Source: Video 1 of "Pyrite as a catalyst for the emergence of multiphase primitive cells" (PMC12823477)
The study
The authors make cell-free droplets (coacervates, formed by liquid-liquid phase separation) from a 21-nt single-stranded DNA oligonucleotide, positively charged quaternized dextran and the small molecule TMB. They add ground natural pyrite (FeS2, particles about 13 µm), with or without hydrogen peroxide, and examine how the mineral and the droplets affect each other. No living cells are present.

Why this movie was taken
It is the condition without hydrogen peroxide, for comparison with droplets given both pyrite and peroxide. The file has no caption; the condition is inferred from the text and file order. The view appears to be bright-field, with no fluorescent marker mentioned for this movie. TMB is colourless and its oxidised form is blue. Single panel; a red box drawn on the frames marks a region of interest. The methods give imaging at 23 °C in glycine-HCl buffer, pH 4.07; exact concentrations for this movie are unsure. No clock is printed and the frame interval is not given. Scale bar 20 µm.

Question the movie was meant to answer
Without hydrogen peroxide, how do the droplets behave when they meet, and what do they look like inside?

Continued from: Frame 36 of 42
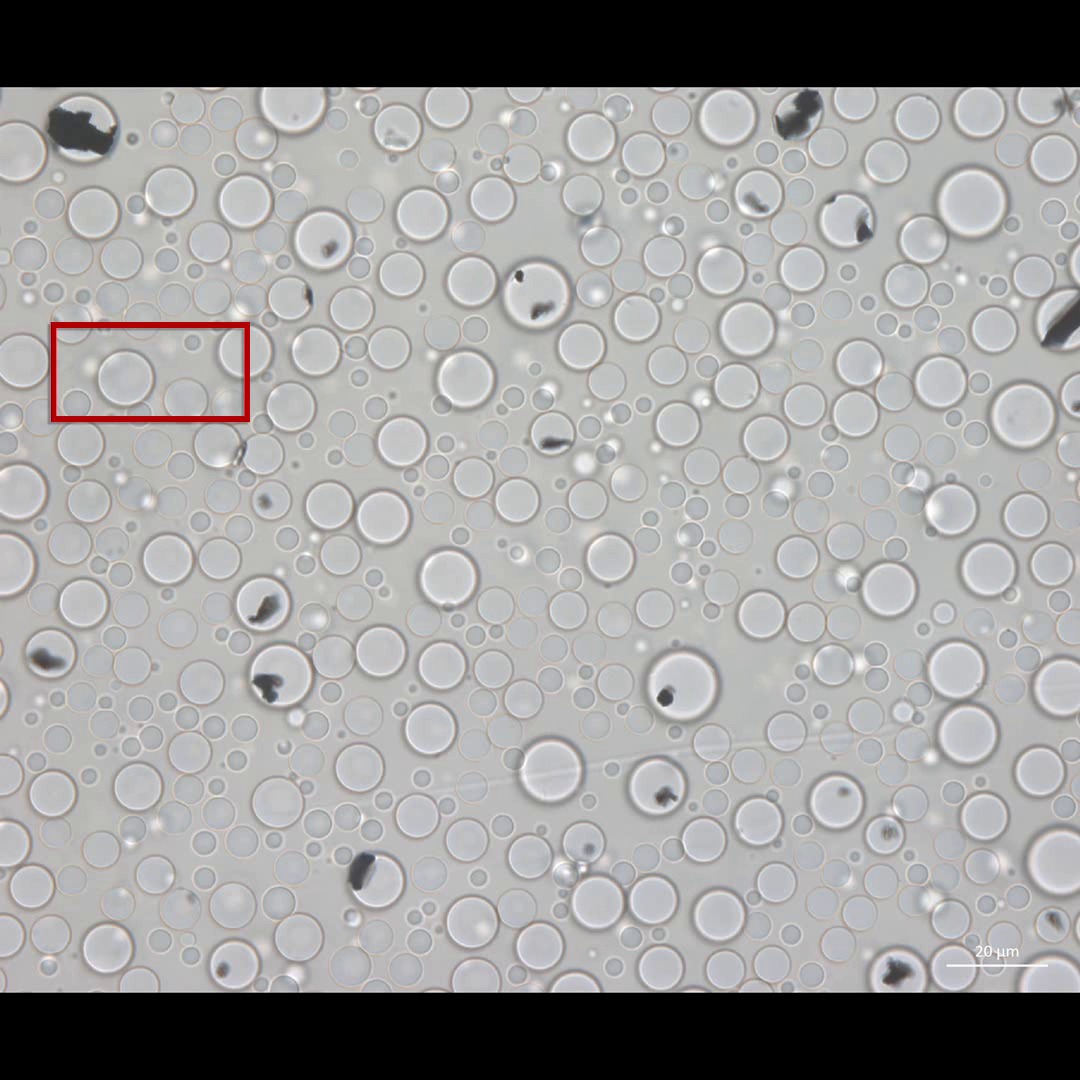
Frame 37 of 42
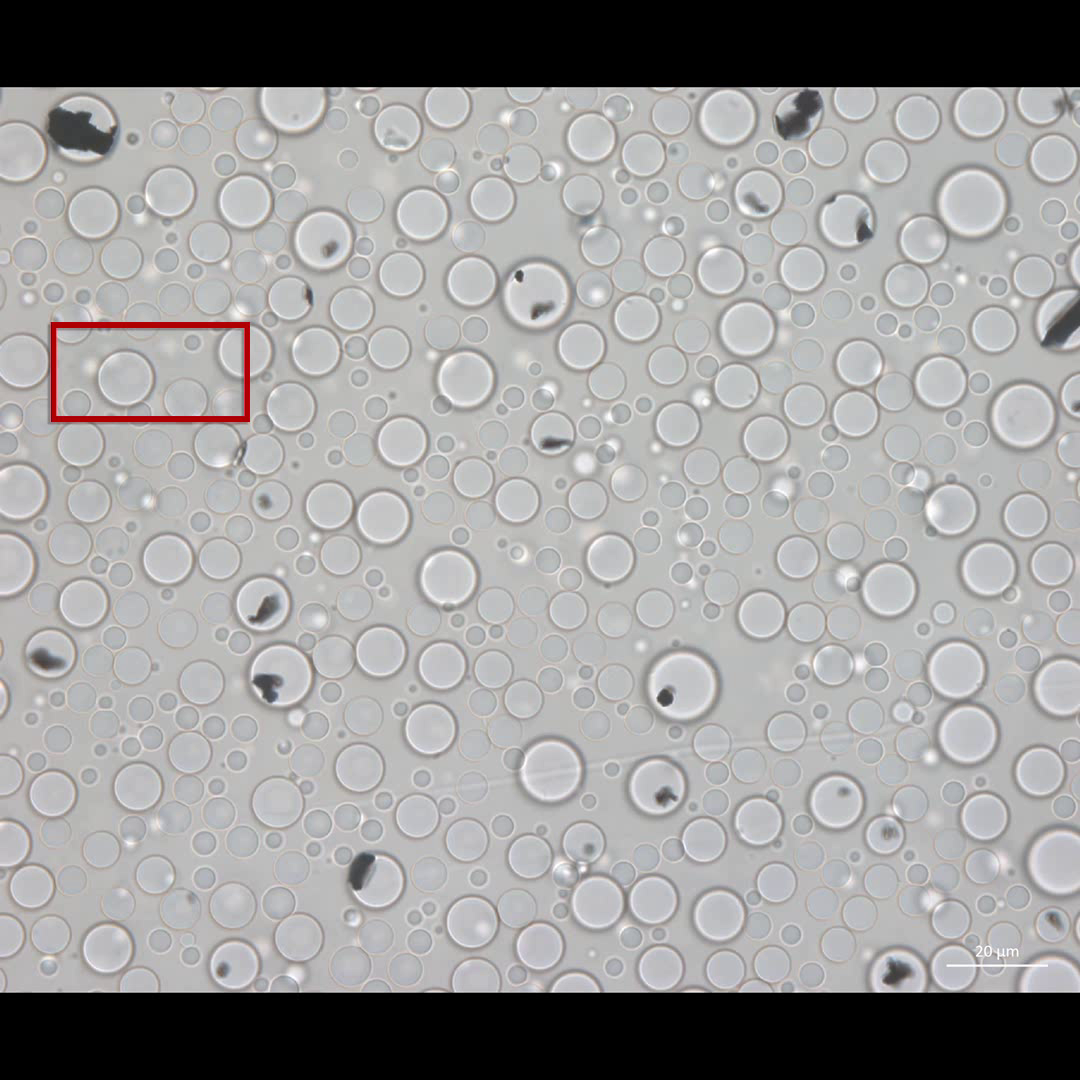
The droplets show no new state, because the recording still holds the previous image. The unchanged outlines therefore add no evidence about how stable the emulsion is or how inactive the mineral is.

In this image the large rim-to-rim pair and a nearby row of three closely spaced droplets keep complete, circular outlines, with no neck or flattened shared wall. Merging would lower their surface area, and the boxed pair has shown that this coacervate can flow and round up. What holds these neighbours apart is thus probably a buffer film, perhaps stabilised by like surface charge, or a difference in height, which these images cannot separate.

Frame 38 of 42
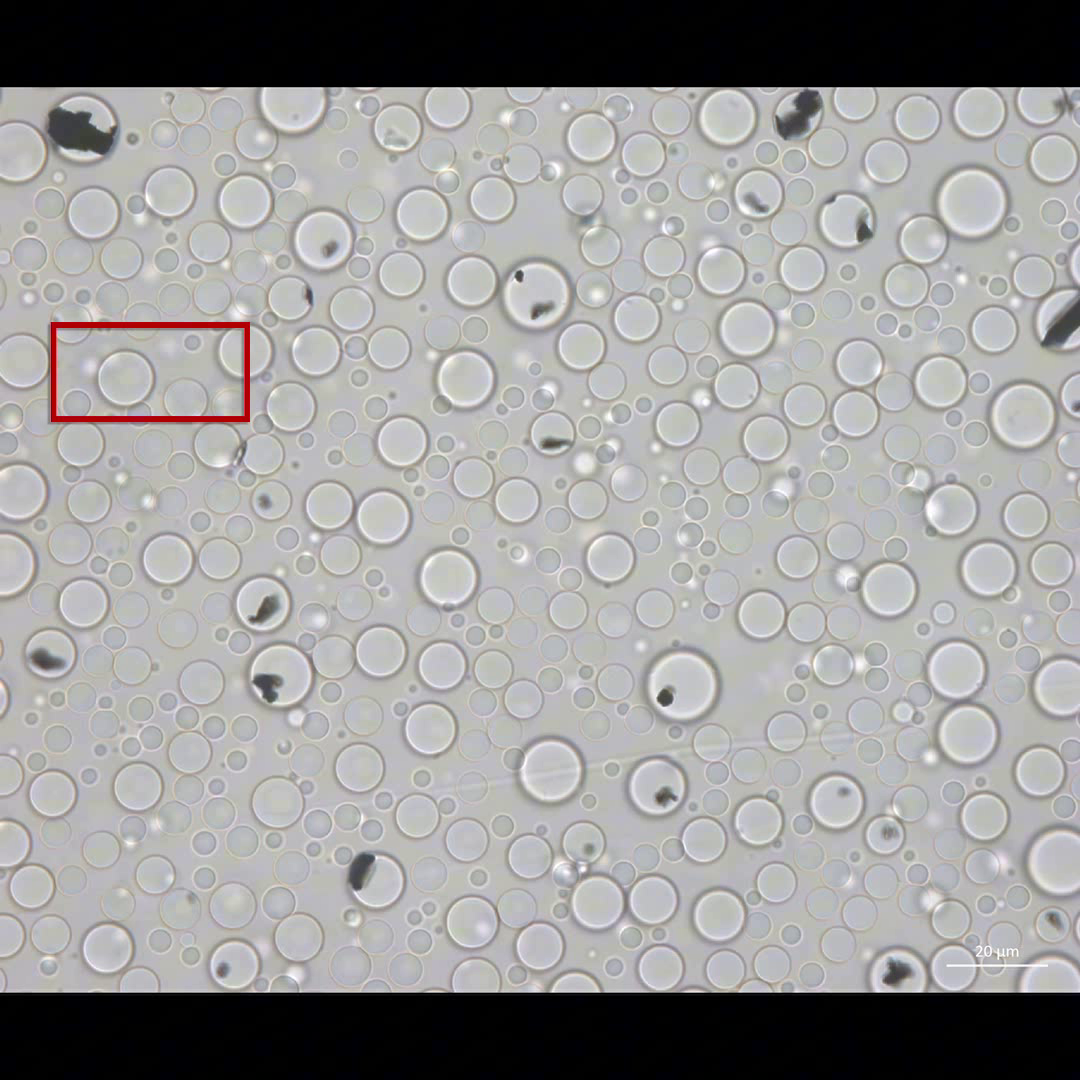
The droplets are again those of the held image, so nothing can be learned here about whether further buffer films have ruptured.

A faint tint shift affects buffer and droplets alike. Because no new moment was recorded, it comes from image compression and not from TMB oxidation. Oxidised TMB would be expected to appear first near the pyrite or to collect in the DNA-rich phase, where its positive charge could bind phosphate. Around the grains there is only the narrow edge fringe present since the start, which does not spread into the host droplets, although bright-field colour would miss a small amount of product.

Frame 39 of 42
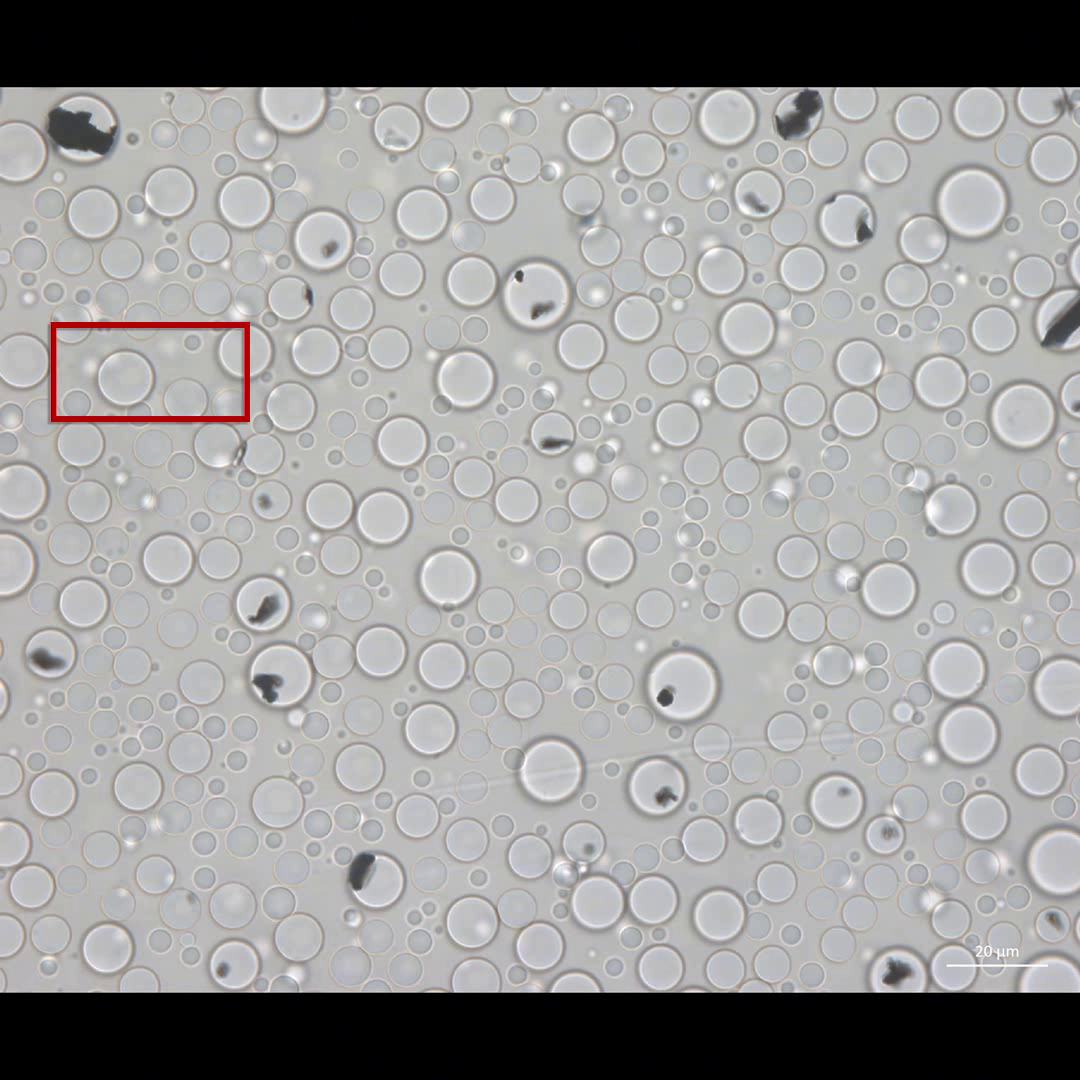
The droplets still show the held image, and the faint tint of the previous frame has gone from buffer and droplets together, as expected for an effect of compression rather than chemistry. Oxidised TMB bound to DNA would not be expected to clear everywhere at once.

Pyrite grains sit inside or at the edges of their hosts, with no vacuoles and no colour spreading from them. They look like passive inclusions, wetted and held by the coacervate. Pyrite in water can itself form hydrogen peroxide and hydroxyl radicals that degrade nucleic acids [PMC1523326], so slow chemistry below what bright-field can detect is not excluded.

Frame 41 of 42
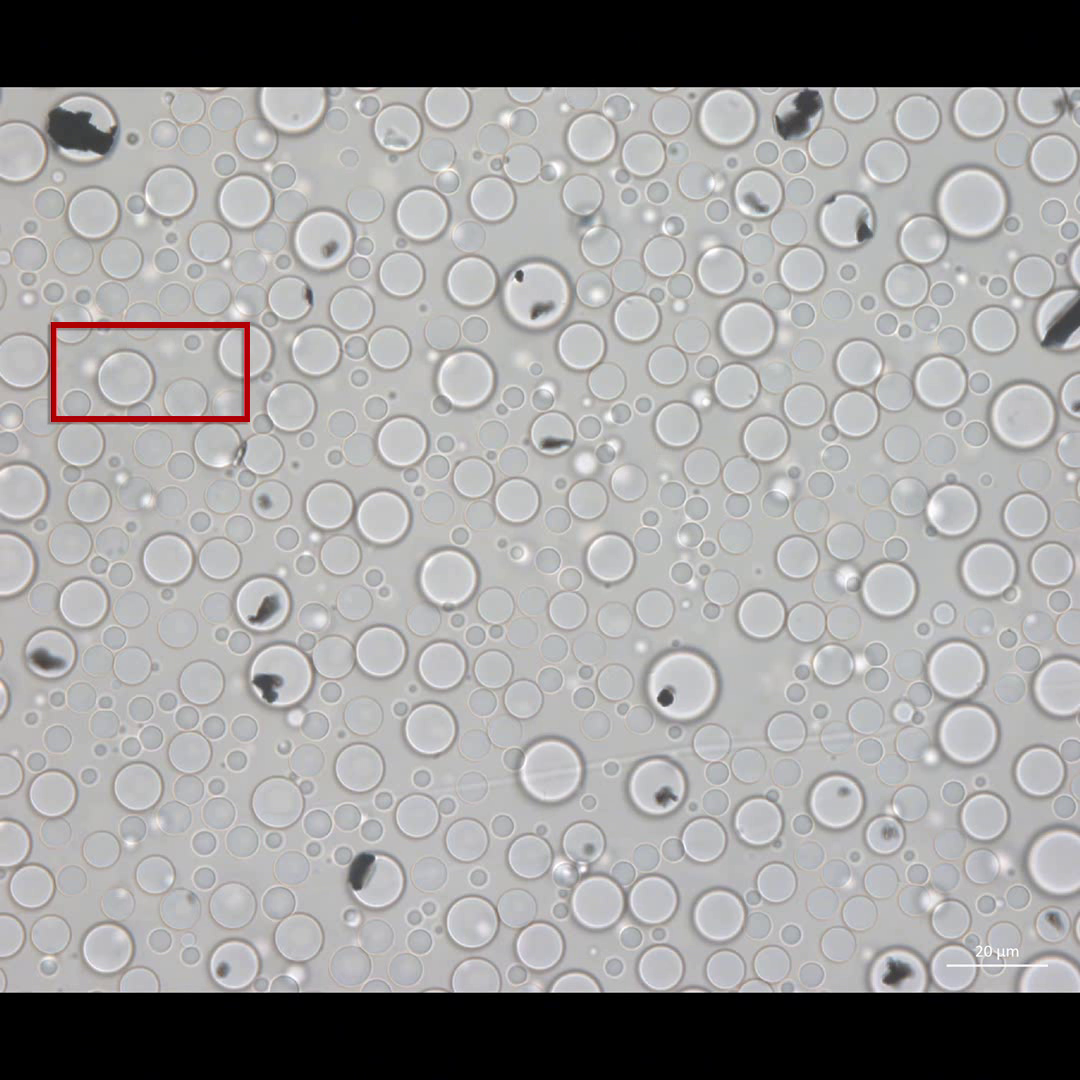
A further group of mineral-free droplets has very probably coalesced. Just beside a large droplet in the right half, two small neighbours about 4.5 and 5.5 µm across have disappeared, and a single circular droplet of about 7 µm now occupies their position. The bright out-of-focus body between them is also gone. The two cannot supply the new droplet's whole volume, and a third droplet of about 5 µm, close to the apparent size of that bright body, would make up the difference. A triple merger is therefore the likeliest reading.

No joined intermediate was recorded, so film rupture and rounding both fall within one image interval, whose length is unknown. The adjacent large droplet is displaced by about 0.3 µm, probably pushed by the reshaping, yet it keeps its size and outline. Nearby, another large droplet has probably absorbed an out-of-focus neighbour about 2 µm across, which vanishes from beside its rim, although the host's growth is too small to measure securely.

The merged interior has no vacuole or internal wall. Elsewhere the boxed droplet, the rim-to-rim pair and the pyrite-bearing droplets are unchanged, so coalescence without added peroxide is sporadic and needs no visible mineral at the site.

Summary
Short DNA and cationic quaternized dextran form coacervate droplets held together by charge attraction, and interfacial tension keeps them round. With pyrite and, by inference, no added peroxide, they form a sporadically coarsening emulsion. The file holds each image for about five frames, so it contains only nine distinct moments (new images at frames 6, 11, 16, 21, 26, 31, 36 and 41), and stillness between these carries no information. A large droplet in the right half absorbed an out-of-focus neighbour by frame 6. Another absorbed two of three small rim neighbours, by frames 11 and 16, growing from 10.0 to 10.3 µm as their volume predicts. The boxed pair was separate through frame 20, peanut-shaped at 21 and circular by 26. By frame 41 a group beside a large droplet, probably three droplets, had become one. Two further tiny droplets were probably absorbed, by frames 31 and 41. Waiting in contact followed by merging within one or two images suggests that contact or drainage of the buffer film, rather than interior stiffness, limits coalescence. Pyrite grains stayed in place, with no visible vacuoles or spreading oxidised TMB. No clock or interval is given, so there are no rates.

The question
Without added peroxide, droplets fuse and relax into one circle when they truly meet, so they behave as liquids. Their interiors look even before and after fusion, without distinct vacuoles or subcompartments. The movie answers this clearly for the boxed pair and the droplet with rim neighbours, but only partly for the population. Roughly five to seven fusions occur among hundreds of droplets, and many apparent contacts, such as the rim-to-rim pair, never merge; they may lie at different heights. Bright-field shows even refractive index, not molecular mixing. In the paper's other movie, by inference the one with peroxide, oxidised-TMB colour fills the field, many interiors are granular, and a small granular droplet entering a large one persists as a distinct round body inside it. No merged droplet here does that, though two movies alone cannot establish the cause.

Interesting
1. Pyrite lies mostly within or at the edge of droplets, and at least one host is oval where grains span it. The coacervate probably wets the mineral, perhaps through DNA or dextran adsorption. I am fairly confident of the association, less of its cause. Pyrite in water can itself form peroxide and hydroxyl radicals and degrade nucleic acids [PMC1523326], so its apparent inactivity may be a matter of time or sensitivity. Contact angles, labelled polymers, inert grains of matching size and longer imaging would test these.

2. Close neighbours can stay separate although merged droplets round readily: of three small droplets on one host, two fused at different times and the third never did. Surface charge may stabilise the buffer film, or some droplets may not touch. My confidence in a real barrier is low. Confocal stacks, zeta potential, varied salt and tweezer-controlled contact would separate these.

3. Tiny droplets persist beside large ones, and the large droplets measured grow in steps at fusions and hold their size otherwise. Coarsening here therefore seems to occur by fusion, with little exchange of polymer through the buffer. ATP-polylysine coacervates likewise showed no measurable Ostwald ripening for an hour [PMC8217494]. Confidence is moderate, because the duration here is unknown. Timed sizing of isolated droplets and tracking labelled DNA between droplets would test it.

